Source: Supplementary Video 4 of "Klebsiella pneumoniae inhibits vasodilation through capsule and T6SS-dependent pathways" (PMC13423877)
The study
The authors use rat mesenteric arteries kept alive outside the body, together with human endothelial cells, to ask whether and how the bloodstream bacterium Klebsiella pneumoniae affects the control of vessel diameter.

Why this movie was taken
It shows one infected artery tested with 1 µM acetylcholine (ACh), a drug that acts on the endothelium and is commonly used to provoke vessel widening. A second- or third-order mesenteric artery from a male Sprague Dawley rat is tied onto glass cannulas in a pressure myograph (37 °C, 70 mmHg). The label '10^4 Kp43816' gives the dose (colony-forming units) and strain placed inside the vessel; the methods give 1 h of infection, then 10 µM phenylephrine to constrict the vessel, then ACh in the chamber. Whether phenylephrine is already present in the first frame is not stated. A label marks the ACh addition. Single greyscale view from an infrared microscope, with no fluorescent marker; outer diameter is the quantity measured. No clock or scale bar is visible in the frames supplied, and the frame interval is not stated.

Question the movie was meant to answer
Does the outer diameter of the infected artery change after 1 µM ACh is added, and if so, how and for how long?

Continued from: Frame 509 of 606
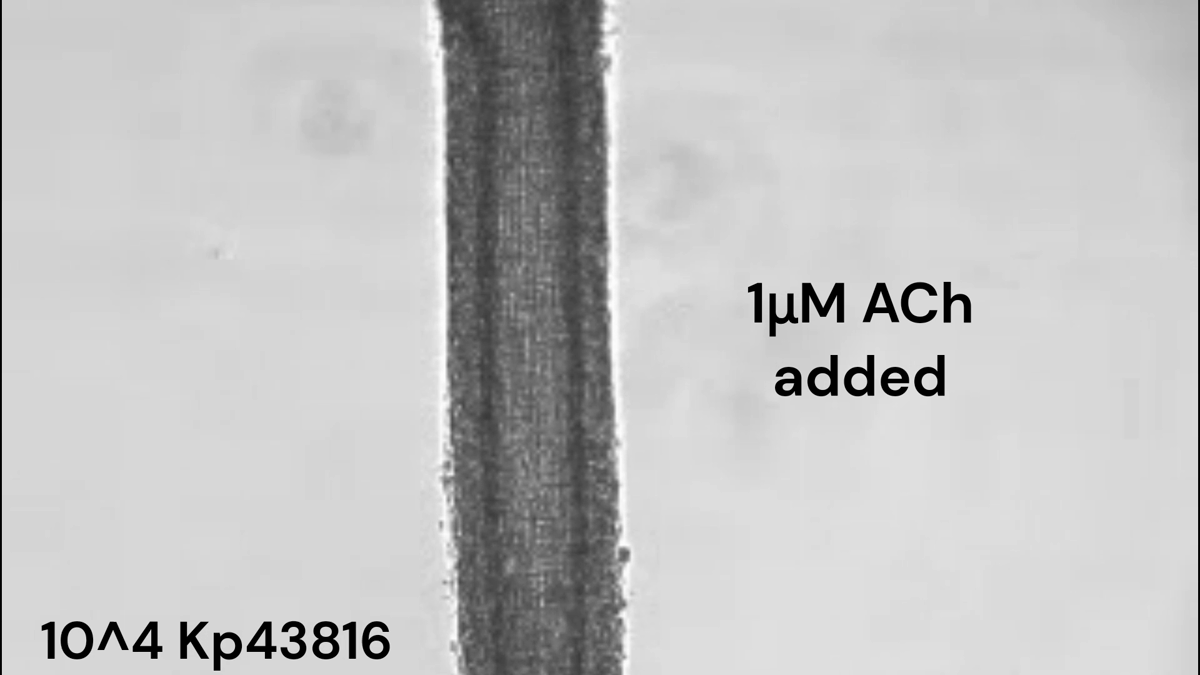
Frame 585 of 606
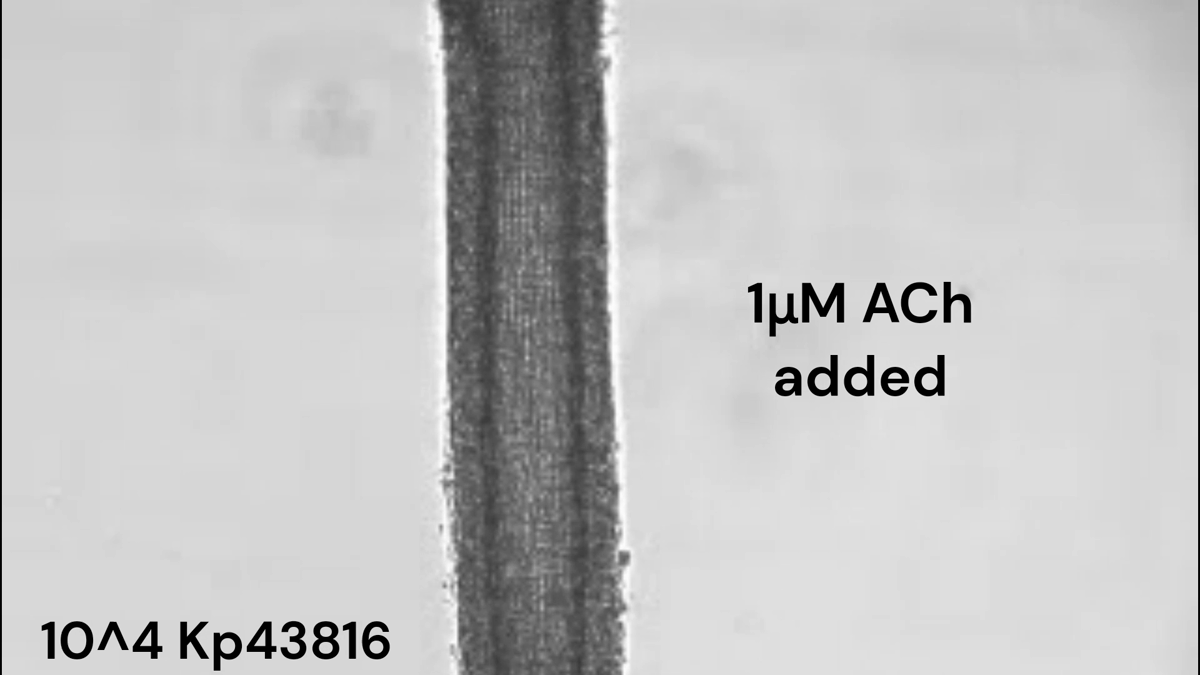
The artery did not visibly change. Its outer borders, probable inner wall borders and adventitial tags stay within about 1% over these 76 frames, and the lengthwise streaks persist, so regained muscle tone still balances the 70 mmHg load.

The contracted state has now lasted roughly 200 frames, longer than the whole widening phase took, with no second dilation or vasomotion at this sampling. The muscle is therefore sustaining its tension, and any ACh remaining in the bath is not re-engaging the endothelium enough to oppose it. My earlier inference that dilator signalling has ended or settled at a low level is strengthened, although slow, matching losses of dilator signal and phenylephrine tone would also leave the calibre flat.

For this artery, the answer is a large but transient dilation to 1 µM ACh: the endothelium could probably start the response but did not maintain it. Whether infection caused that needs an uninfected artery.

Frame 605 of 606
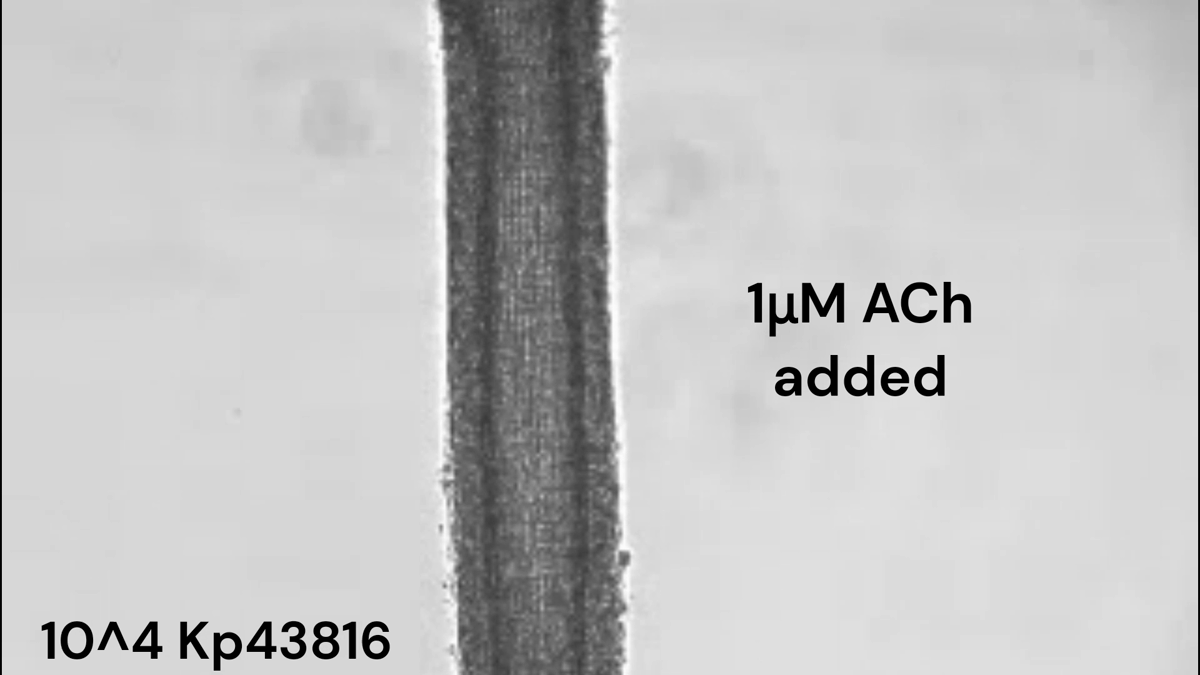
The artery did not visibly change. Its outer borders, probable inner wall borders and adventitial tags stay in place within measurement noise over these 20 frames, and the lengthwise streaks persist, so the muscle is still holding its regained tone against the 70 mmHg load as the movie ends.

The recording therefore closes on a stable contracted state, with no late recovery of the dilation. That sustained tone shows that the muscle can still contract after relaxing, so the vessel has not simply lost contractility.

My last note put the loss of dilation on the endothelium too firmly: if cholinesterase in the wall removed the ACh, a capable endothelium would also have fallen silent. Receptor desensitisation and infection-impaired nitric oxide or hyperpolarising signals remain equally possible. This artery shows a large, transient response; only matched uninfected vessels could show whether Klebsiella shortened it.

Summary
The artery's calibre is set by smooth muscle tension opposing 70 mmHg. The muscle starts with marked tone, probably from phenylephrine, and holds nearly steady to frame 127, just after the ACh label appears. Known ACh signalling runs through endothelial calcium to nitric oxide and hyperpolarisation, which relax muscle; none of these was measured here.

The wall begins widening around frames 129-131 and dilates strongly to about 190. After a shallow dip it is widest near 247, with mid-vessel outer diameter about 60% above its pre-ACh value. The wall thins, and the lengthwise streaks, probably intimal and elastic-lamina folds, give way to a mesh. The muscle then shortens again with no washout labelled. Between about 271 and 320 it does so in rhythmic steps, every six or seven frames and in phase along the vessel, probably vasomotion. Nearly four-fifths of the widening is lost by 343; constriction tails off and is flat from about 415 to 605. The muscle therefore kept its ability both to relax and to contract. The drifting body around 331-363 did not visibly alter tone, and an abrupt lengthwise slide at 187-195 was probably mechanical.

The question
Yes: the infected artery's outer diameter changes after 1 µM ACh, in a large but transient dilation. Half the widening is reached by about frame 161 and half is lost by about 305. The last frame is about 5% wider than just before ACh. The frame interval is unknown, so seconds cannot be given; if the swings have the 5-20 s period reported for vasomotion (PMC7418934), the dilation lasted roughly 2-8 minutes, which is a guess.

This movie alone does not show what *Klebsiella* did. In the paper's companion clips, an uninfected artery given 1 µM ACh widens by about two-thirds and stays wide to the end of its clip. An uninfected artery given 100 nM widens by about 65% and then returns with similar swings, while an infected one barely moves. That fits infection weakening and shortening the response, but it is one vessel each, clips may be sped up or cut differently, and washout is not marked.

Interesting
1. Vasomotion appears only while tone returns, absent before ACh and after about 320. In phenylephrine-treated rat mesenteric arteries it needs endothelial nitric oxide (PMC7418934), so the infected endothelium may still be partly active as the dilation fails. The swings are clear and segment-wide; the cause is uncertain, and pressure fluctuation is not excluded. Record pressure and muscle calcium, and add a nitric oxide synthase inhibitor during the decline.

2. The upper segment relaxed late and less (about 40% against 60% at mid-vessel), and its lumen closed first. ACh sensitivity is clustered in healthy endothelium (PMC4836367), so this need not be infection; uneven tone or ACh arrival could also explain it. Map endothelial calcium and adherent bacteria along the vessel, with a gap-junction blocker.

3. Frames 159 and 305 have the same mid-vessel outer diameter, yet the centre is more streaked during dilation and more mesh-like during constriction. The inner lining may refold later than the muscle shortens. I have low to moderate confidence, because focus also affects texture and the segment had slid between them. Image labelled elastin through the cycle.

